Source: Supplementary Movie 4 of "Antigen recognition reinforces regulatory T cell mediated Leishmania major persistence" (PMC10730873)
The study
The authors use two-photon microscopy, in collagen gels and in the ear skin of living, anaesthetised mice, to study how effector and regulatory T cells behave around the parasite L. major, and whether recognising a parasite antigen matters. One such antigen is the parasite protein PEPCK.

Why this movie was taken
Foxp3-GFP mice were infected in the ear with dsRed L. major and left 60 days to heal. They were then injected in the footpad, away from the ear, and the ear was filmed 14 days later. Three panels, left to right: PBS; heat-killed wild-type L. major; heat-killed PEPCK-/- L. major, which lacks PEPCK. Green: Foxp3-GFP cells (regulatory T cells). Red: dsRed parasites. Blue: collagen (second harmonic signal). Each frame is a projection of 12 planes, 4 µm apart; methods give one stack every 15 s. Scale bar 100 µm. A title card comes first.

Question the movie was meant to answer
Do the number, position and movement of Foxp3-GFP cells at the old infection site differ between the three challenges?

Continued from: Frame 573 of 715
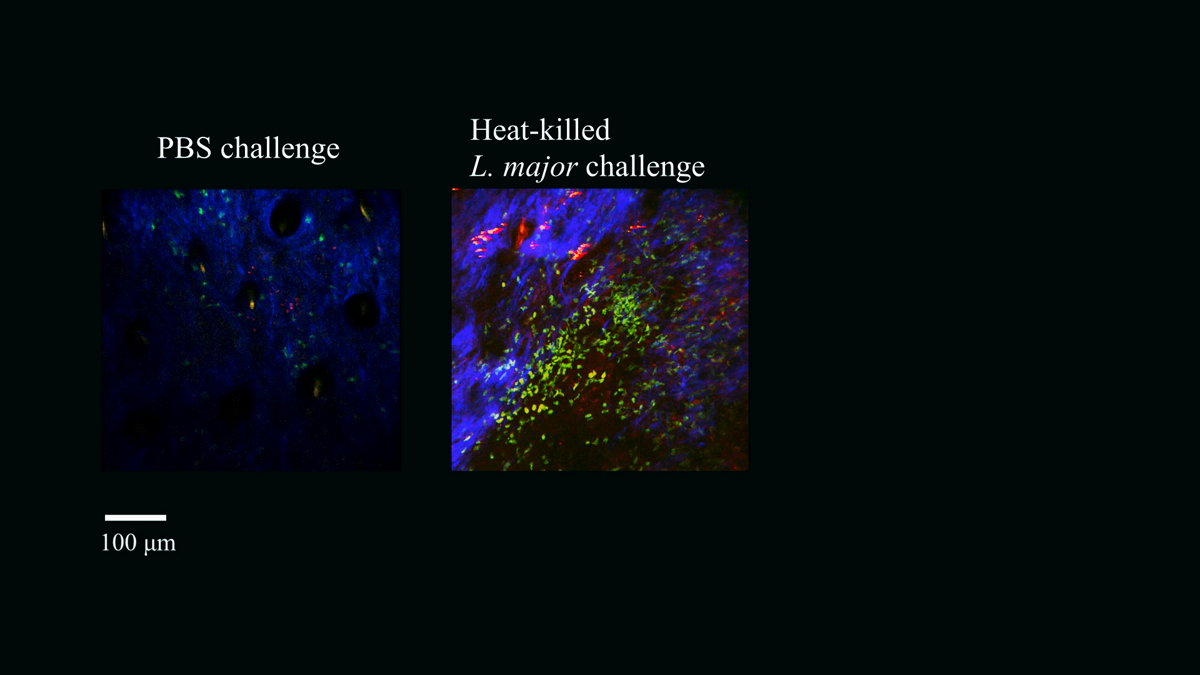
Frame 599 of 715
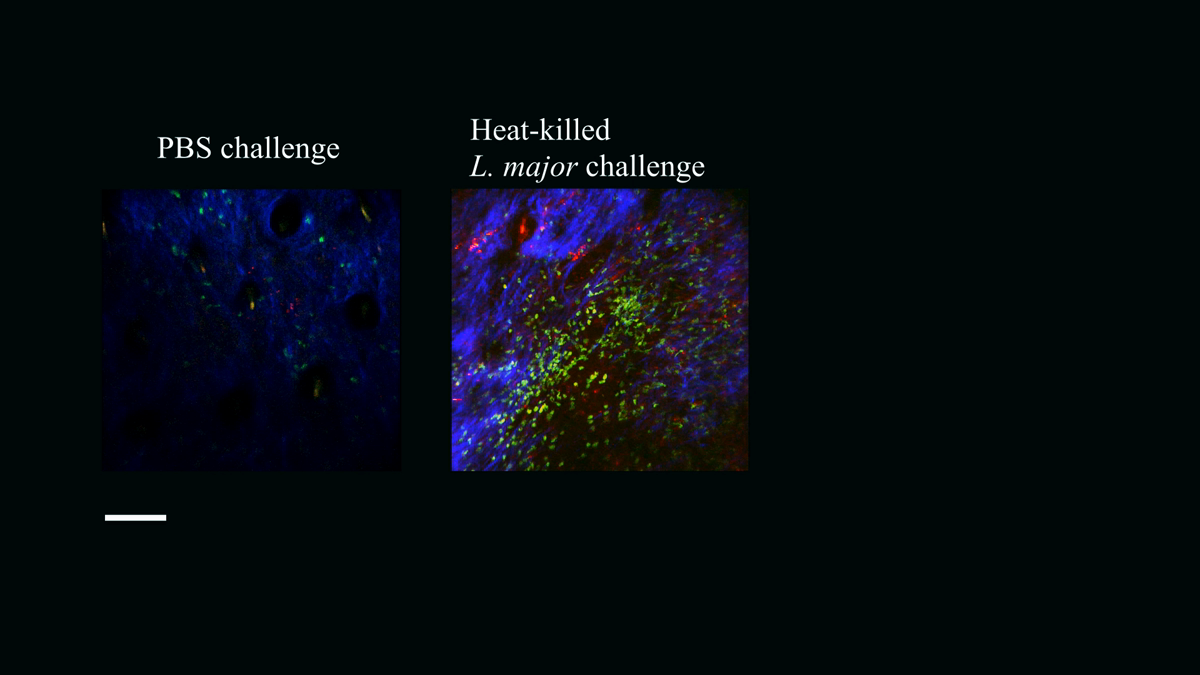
The regulatory T cells behave as a settled population at the old lesion after the heat-killed *L. major* challenge. In this replay of the same recording, the dense knot at one end of the band and the bright cells in the collagen-poor zone keep their places, while neighbours change outline or shift by about a cell width. In other work, acute skin inflammation sets more than half of the regulatory cells moving within a day, but most are immotile again by day six although still clustered (PMC8143438). This crowd resembles the later state. The knot might be a niche of antigen-presenting cells, but those are unlabelled.

The band keeps its spacing as collagen rises within it and falls beside the follicle, so the imaged depth is probably shifting. The dsRed foci lose much of their sideways smear, and short streaks appear at the end of one while its core stays put; neither shows parasite killing or migration.

After PBS, most cells again stay put while the one that visited the parasites continues away from them. Abundance therefore separates the two challenges more clearly than movement does.

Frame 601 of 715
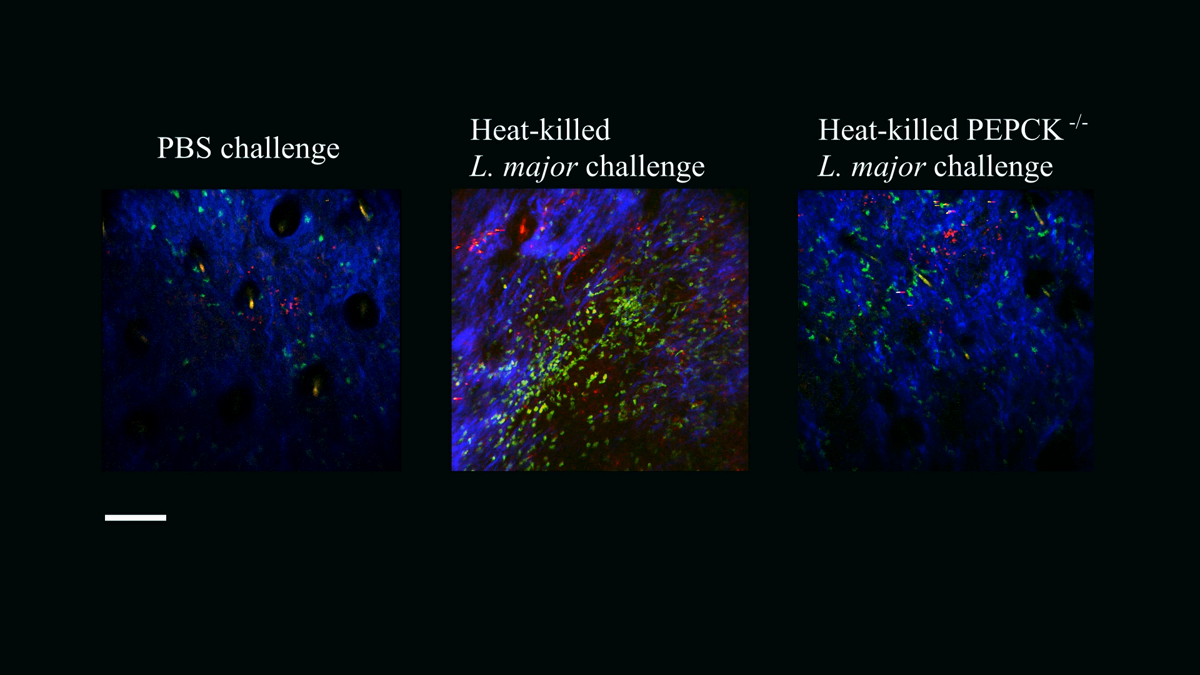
Without PEPCK in the challenge, the regulatory T cells form no dense band in the old lesion: about 150 Foxp3-GFP cells are spread through the collagen, against some 60 after PBS and about 400 after wild-type parasites. In other work, PEPCK-specific CD4 T cells are a readily detected part of the C57BL/6 response (PMC8483310), so their loss may explain much of the shortfall. The intermediate number could reflect other parasite antigens or variation between animals and fields.

Several of these cells press around one hair shaft, elongated against it. Perifollicular sites are where skin CD4 memory cells cluster with antigen-presenting cells in other work (PMC4866325), so this may be a local niche.

Parasites still persist, as a compact dsRed cluster with looser spots around it. A few regulatory cells lie among those spots, but typical spot-to-cell distances, near 16 µm, are no shorter than after PBS and match chance, so there is no sign of attraction. Short saturated streaks, bright in several channels, lie side-on like scan artefacts and should not be counted as parasites.

Collagen fills the tissue between follicles, consistent with little inflammatory displacement of matrix. Many cells are irregular or elongated, which suggests crawling, but this first time point cannot show it.

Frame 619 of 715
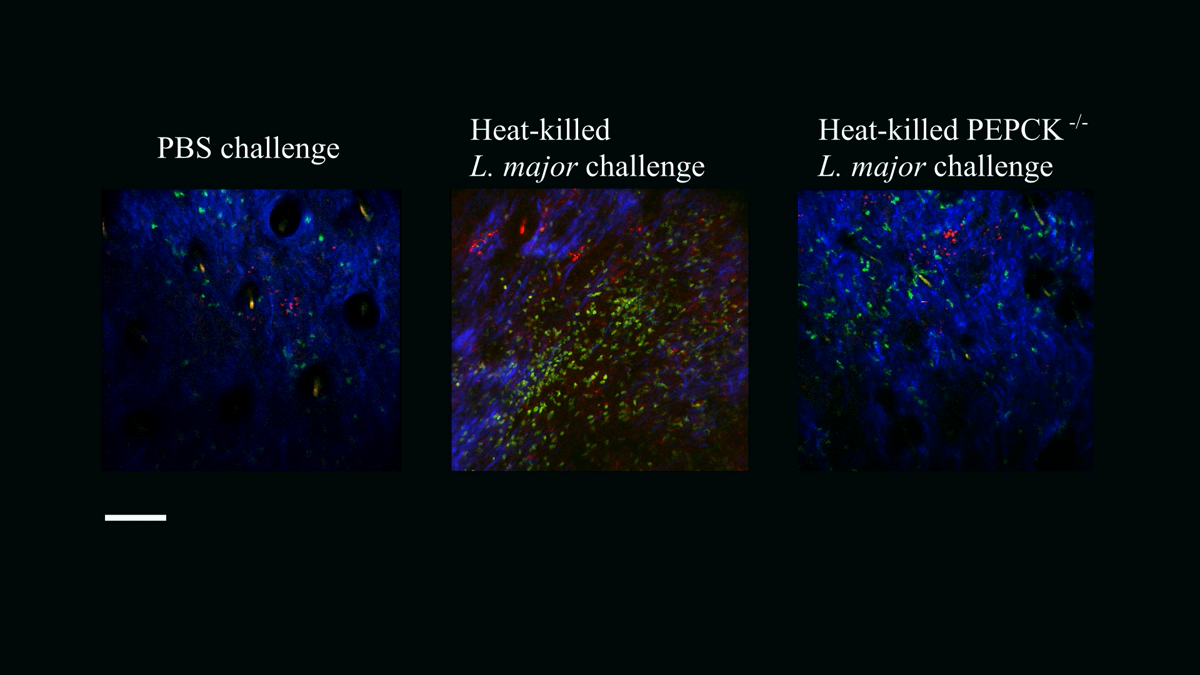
Without PEPCK in the challenge, the regulatory T cells remain scattered and mostly local, yet at least one is crawling among parasites. This Foxp3-GFP cell lengthens and works its way about 10 µm between the loose dsRed spots, skirting the compact cluster rather than joining it. Others change outline or shift by about a cell width; the cells around the hair shaft hold their places, and so do the parasites. If distinct stacks are 15 s apart this probably spans about 3 minutes, in which a T cell crawling steadily at 5 µm/min would cover roughly 15 µm, so most cells are paused or probing locally.

Most cells stay put in all three ears, so the difference remains mainly in abundance. PEPCK recognition probably acts earlier, on expansion, homing or retention. The replayed wild-type panel dims in every channel, so its weaker GFP is not Treg loss.

The saturated streaks mostly vanish almost at once, as brief acquisition artefacts would.

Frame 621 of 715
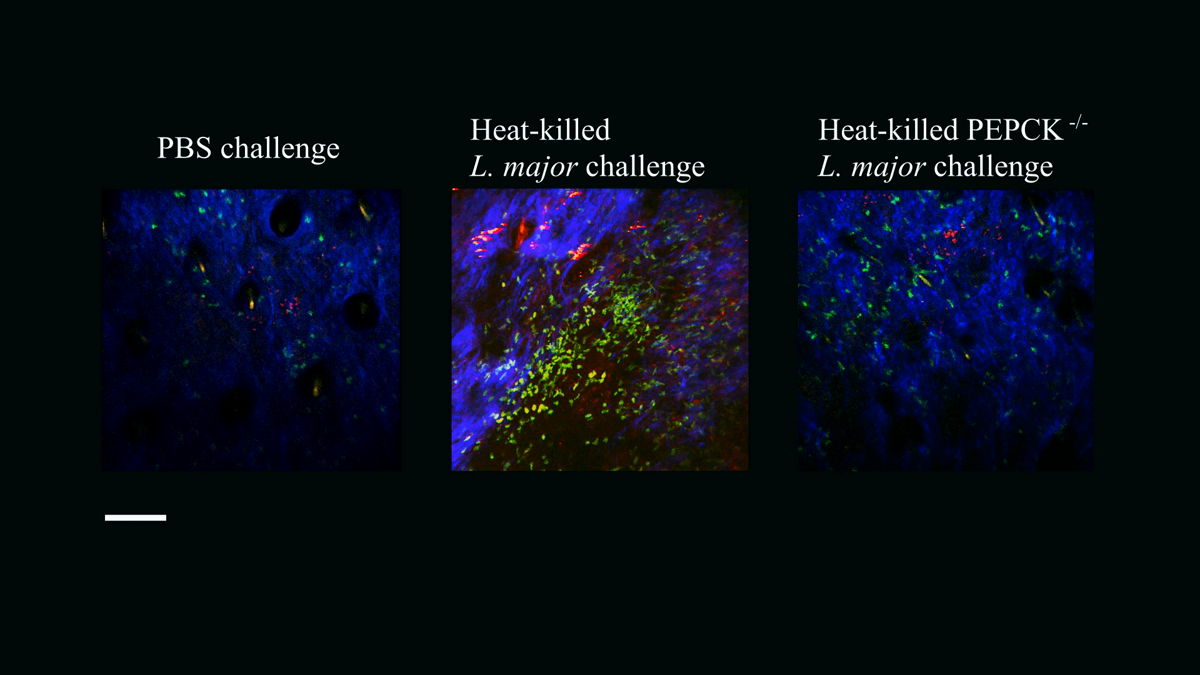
The regulatory T cells have not surged in the ear challenged with wild-type parasites. GFP, dsRed and collagen signals brighten together while the other two ears hardly change, and this comes 48 frames after the last such jump, so that recording has restarted again.

The restart again sets its end beside its start. The dense Treg knot, the bright pair in the collagen-poor zone and a nearby parasite focus are offset by only about 3 to 6 µm, in a similar direction to the collagen around them. That is slow drift of the dermis, less than a cell's width. The Tregs thus keep their place relative to parasites and matrix, fitting a population that settled before filming.

The cells remain elongated roughly along the collagen, within about 15° of the fibres on average and as consistently at the end as at the start, although they look slightly rounder. Matrix guidance or confinement between fibres could hold that shape.

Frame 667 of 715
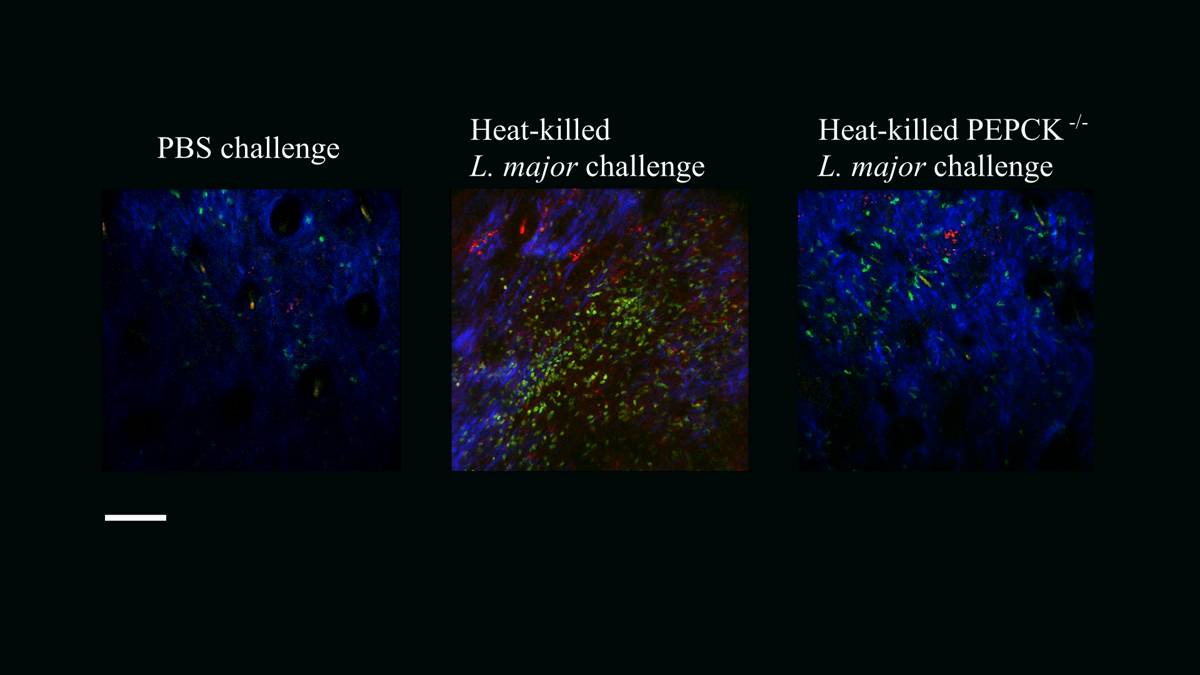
The regulatory T cells in the PEPCK-/- ear still do not converge on the compact parasite cluster. The Foxp3-GFP cell among the loose dsRed spots crawls roughly another 15 µm, then rounds up beside one spot and stops, as a T cell might on meeting an antigen-presenting or infected cell; nothing here labels that contact. Most others stay local, and the cells around the hair shaft keep their positions. Their typical length does not change, so there is no general stretching or polarisation.

If distinct stacks are 15 s apart this adds about 7 or 8 minutes, enough for sustained crawling at 5 µm/min to carry a cell nearly 40 µm. Over about seven minutes some three quarters of the cells still have a cell within 6 µm, so most are probing locally. Hair, parasites and collagen keep their arrangement to within about 2 µm, so the few movers are real.

In the replayed wild-type ear, the Treg knot and bright cells in the collagen-poor zone again hold their places as every channel dims. One dsRed focus grows and loses smeared streaks at one end while its core stays within about 5 µm, which is not parasite migration.

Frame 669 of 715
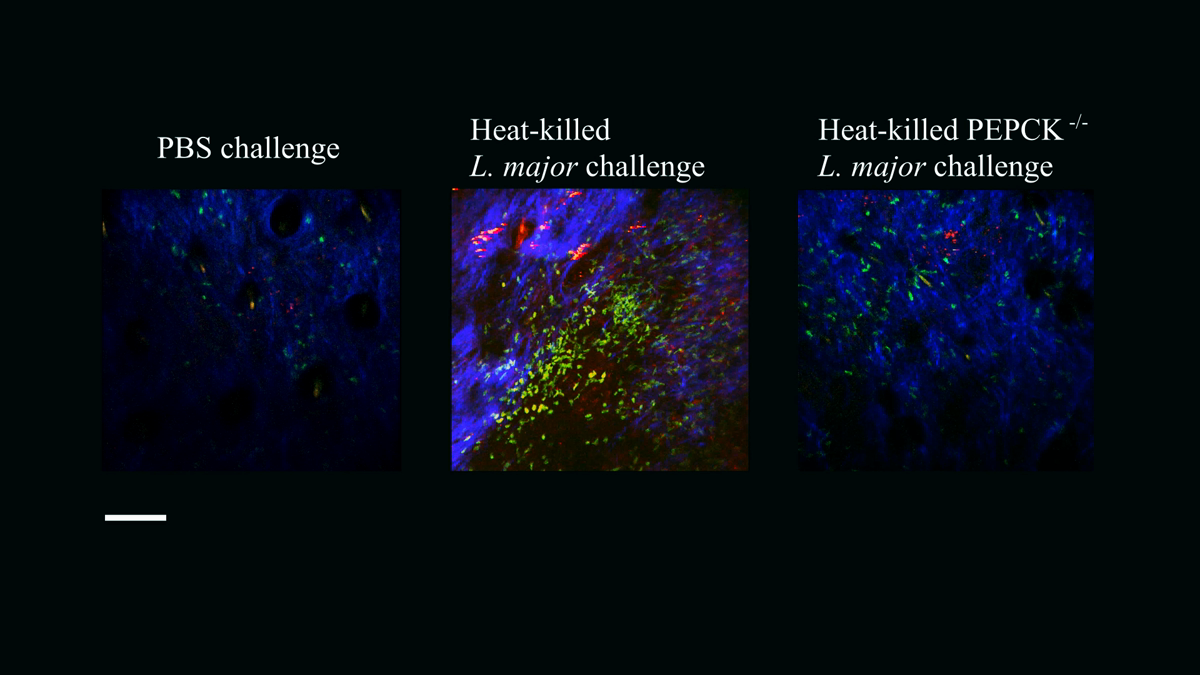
The regulatory T cells have not multiplied or brightened in the wild-type-challenged ear. Its GFP, dsRed and collagen signals jump together again while the other two ears barely change, so the recording has restarted and adds no new biological time.

This restart repeats the comparison of end with start, probably about 7 minutes apart if distinct stacks are 15 s apart. The dense Treg knot, the bright pair in the collagen-poor zone and the nearby dsRed focus match to within about 6 µm. Much of the population therefore stays beside the same landmarks.

The deeper part of the collagen-poor zone holds fewer than 20 visible Foxp3-GFP cells at the start and about 30 at the end. Through the recording these extra cells brighten gradually in place rather than crossing the gap from the band. Collagen rises within the band and falls beside the follicle over the same minutes, so a shift in depth that brings other cells into the projection is the likelier cause, though a little local movement cannot be excluded.

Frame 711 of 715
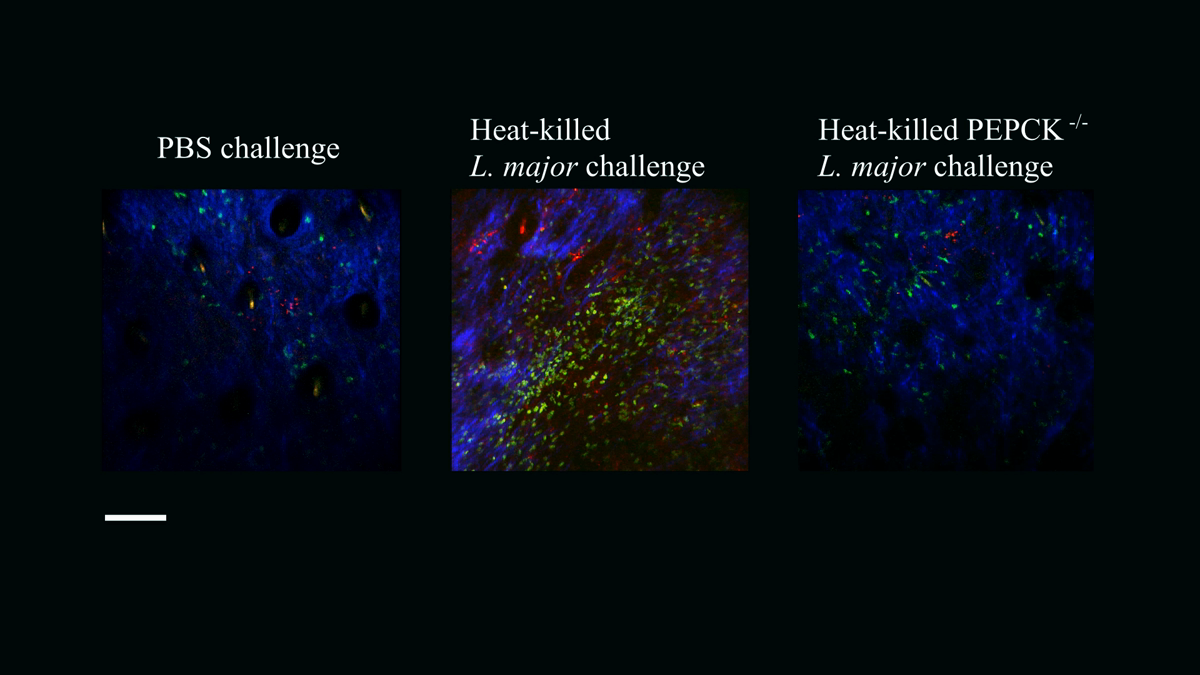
The regulatory T cells end as they began: a crowd in the old lesion after wild-type challenge, an intermediate scatter without PEPCK, and sparse cells after PBS, with no mass migration in any ear. In the replayed wild-type ear, the dense knot and the bright pair in the collagen-poor zone again stay put, while rounded Foxp3-GFP cells gradually appear deeper in that zone. Collagen fibres also emerge among the band's cells, and the follicle's signal shrinks from a long streak to a compact spot. Collagen cannot be laid down in minutes, so a shift in depth is likelier than Treg wandering. In the PEPCK-/- ear, the Treg that crawled among the loose parasites stays parked beside one, and all channels dim together. PBS brightens in every channel because its recording has restarted.

PEPCK recognition therefore most plausibly sets how many regulatory cells accumulate, before filming, rather than how they move. Parasites persist in all three ears; roughly 150 or more dsRed spots are detectable after wild-type challenge, against 50 to 60 in each of the others. That fits the title card's claim of reactivation, but one field per challenge, overlap of the two reporters and uneven brightness cannot establish it.

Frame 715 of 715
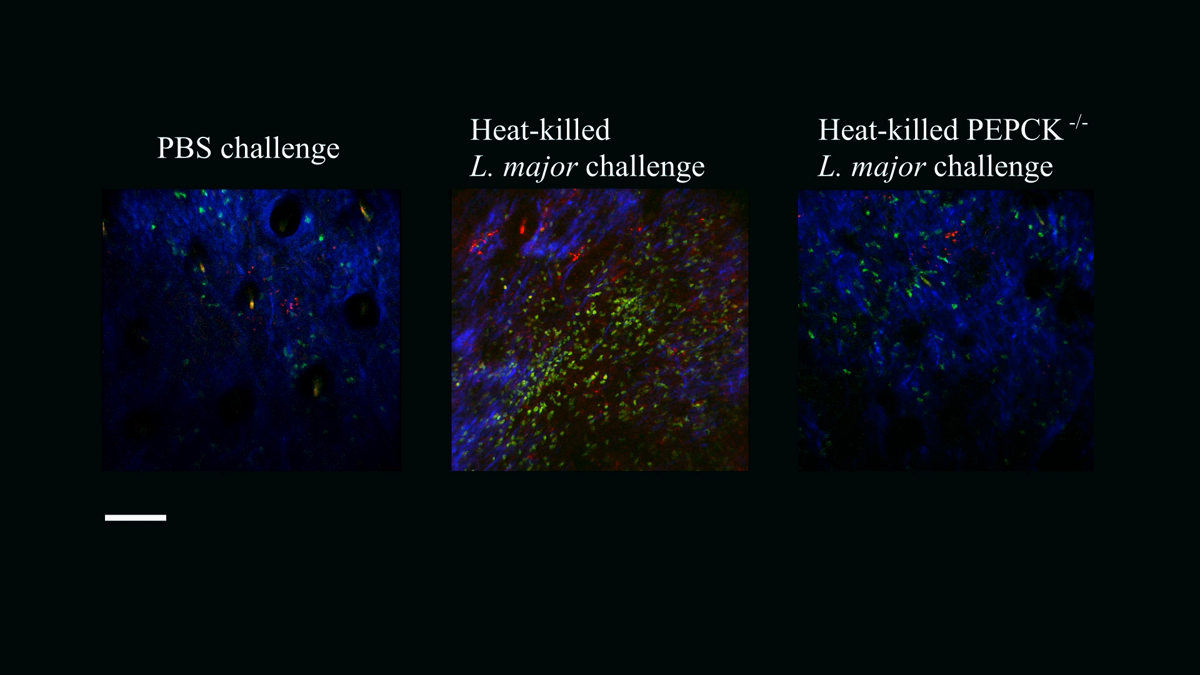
The regulatory T cells do not redistribute in this last stretch, which lasts less than a minute if distinct stacks are 15 s apart. After wild-type challenge, the dense knot, the bright cells in the collagen-poor zone and the nearby dsRed foci keep their arrangement while all channels dim slightly. The sparse PBS population also stays put.

In the PEPCK-/- ear, the Foxp3-GFP cells keep their positions and typical lengths, and the collagen around them is unchanged. The cell parked among the loose parasites is stretched out again, so it has probably stayed alive to its surroundings rather than becoming fixed there.

The three ears therefore still differ mainly in Treg abundance. Cause remains open: linking PEPCK-dependent accumulation to parasite regrowth would need parasite counts in replicate mice and a test of whether removing these Tregs restores control.

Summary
Healed skin keeps *L. major* in check through balance: in other work, Th1 cells drive macrophages to kill parasites, while regulatory T cells restrain that attack. The opening cards and drawings (frames 1 to about 446) set out the plan: ear infection, 60 days of healing, footpad challenge, then imaging 14 days later.

After PBS (from about frame 447), a small parasite focus persists among some 60 scattered Foxp3-GFP cells. After wild-type parasites (from about 525), about 400 form a dense band beside and within a collagen-poor zone. Without PEPCK (from about 601), about 150 are spread through the collagen, several pressed around a hair shaft.

In each ear most cells stay local. If distinct stacks are 15 s apart, the recordings last about 16 minutes for PBS, probably about 7 for the replayed wild-type ear and 18 for PEPCK-/-. A few cells do crawl: one Treg leaves the parasite focus after PBS, and one threads between loose parasites without PEPCK. The tissue drifts by only a few µm; in the wild-type ear a depth shift explains much of the apparent change. Footpad antigen probably expanded Tregs that reached or stayed in the ear before filming.

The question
The movie answers it partly. Number differs clearly between these three fields: highest after wild-type challenge, intermediate without PEPCK, lowest after PBS (frames 525 and 601). Position differs too: a dense band after wild-type challenge, scattered cells in the other two. Tregs lie no closer to parasites without PEPCK than after PBS. Movement shows no clear difference: over about seven minutes, roughly 85% of positions after PBS and 70 to 75% in the other two still hold a cell within 6 µm, whereas transferred Th1 cells in infected skin (Supplementary Movie 1) mostly move away. Crowding and the depth shift make the wild-type figure least certain, and its repeats (573, 621, 669) add no new time.

One field per challenge cannot show that PEPCK recognition caused the difference. Parasites persist in all three, with more dsRed spots after wild-type challenge, but reactivation, the title card's claim, is not established.

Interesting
1. The densest Treg band lies apart from the brightest dsRed foci after wild-type challenge (525, 573), although small dsRed spots are mixed in among the Tregs. Tregs may gather around antigen-presenting cells or vessels rather than heavily infected cells. I am moderately sure of the separation, unsure of the cause. Labelling CD11c cells, vessels and macrophages, and measuring distances in 3D, would test it.

2. Many of these Tregs occupy tissue with little collagen signal (525, 621). Inflammation may have displaced or degraded matrix, but ear tilt or depth could produce the same view, and collagen fibres emerge among the cells later (711), so confidence is low. Full-depth second harmonic stacks and collagen histology in replicate ears would decide.

3. The PEPCK-/- ear holds more Tregs than PBS (601). Other parasite antigens may expand or retain Tregs; differences between animals could also explain it. Confidence is low to moderate. Replicate counts, with PEPCK-tetramer staining and Ki-67, would separate antigen specificity from local division.

4. Single Tregs visit parasites: one crawls out of the focus after PBS (447 to 523), and one stops beside a parasite spot without PEPCK (601 to 667). I am confident of both movements, but not of any contact with infected cells. Labelled phagocytes and a reporter of T-cell receptor signalling would show whether such visits involve antigen recognition.

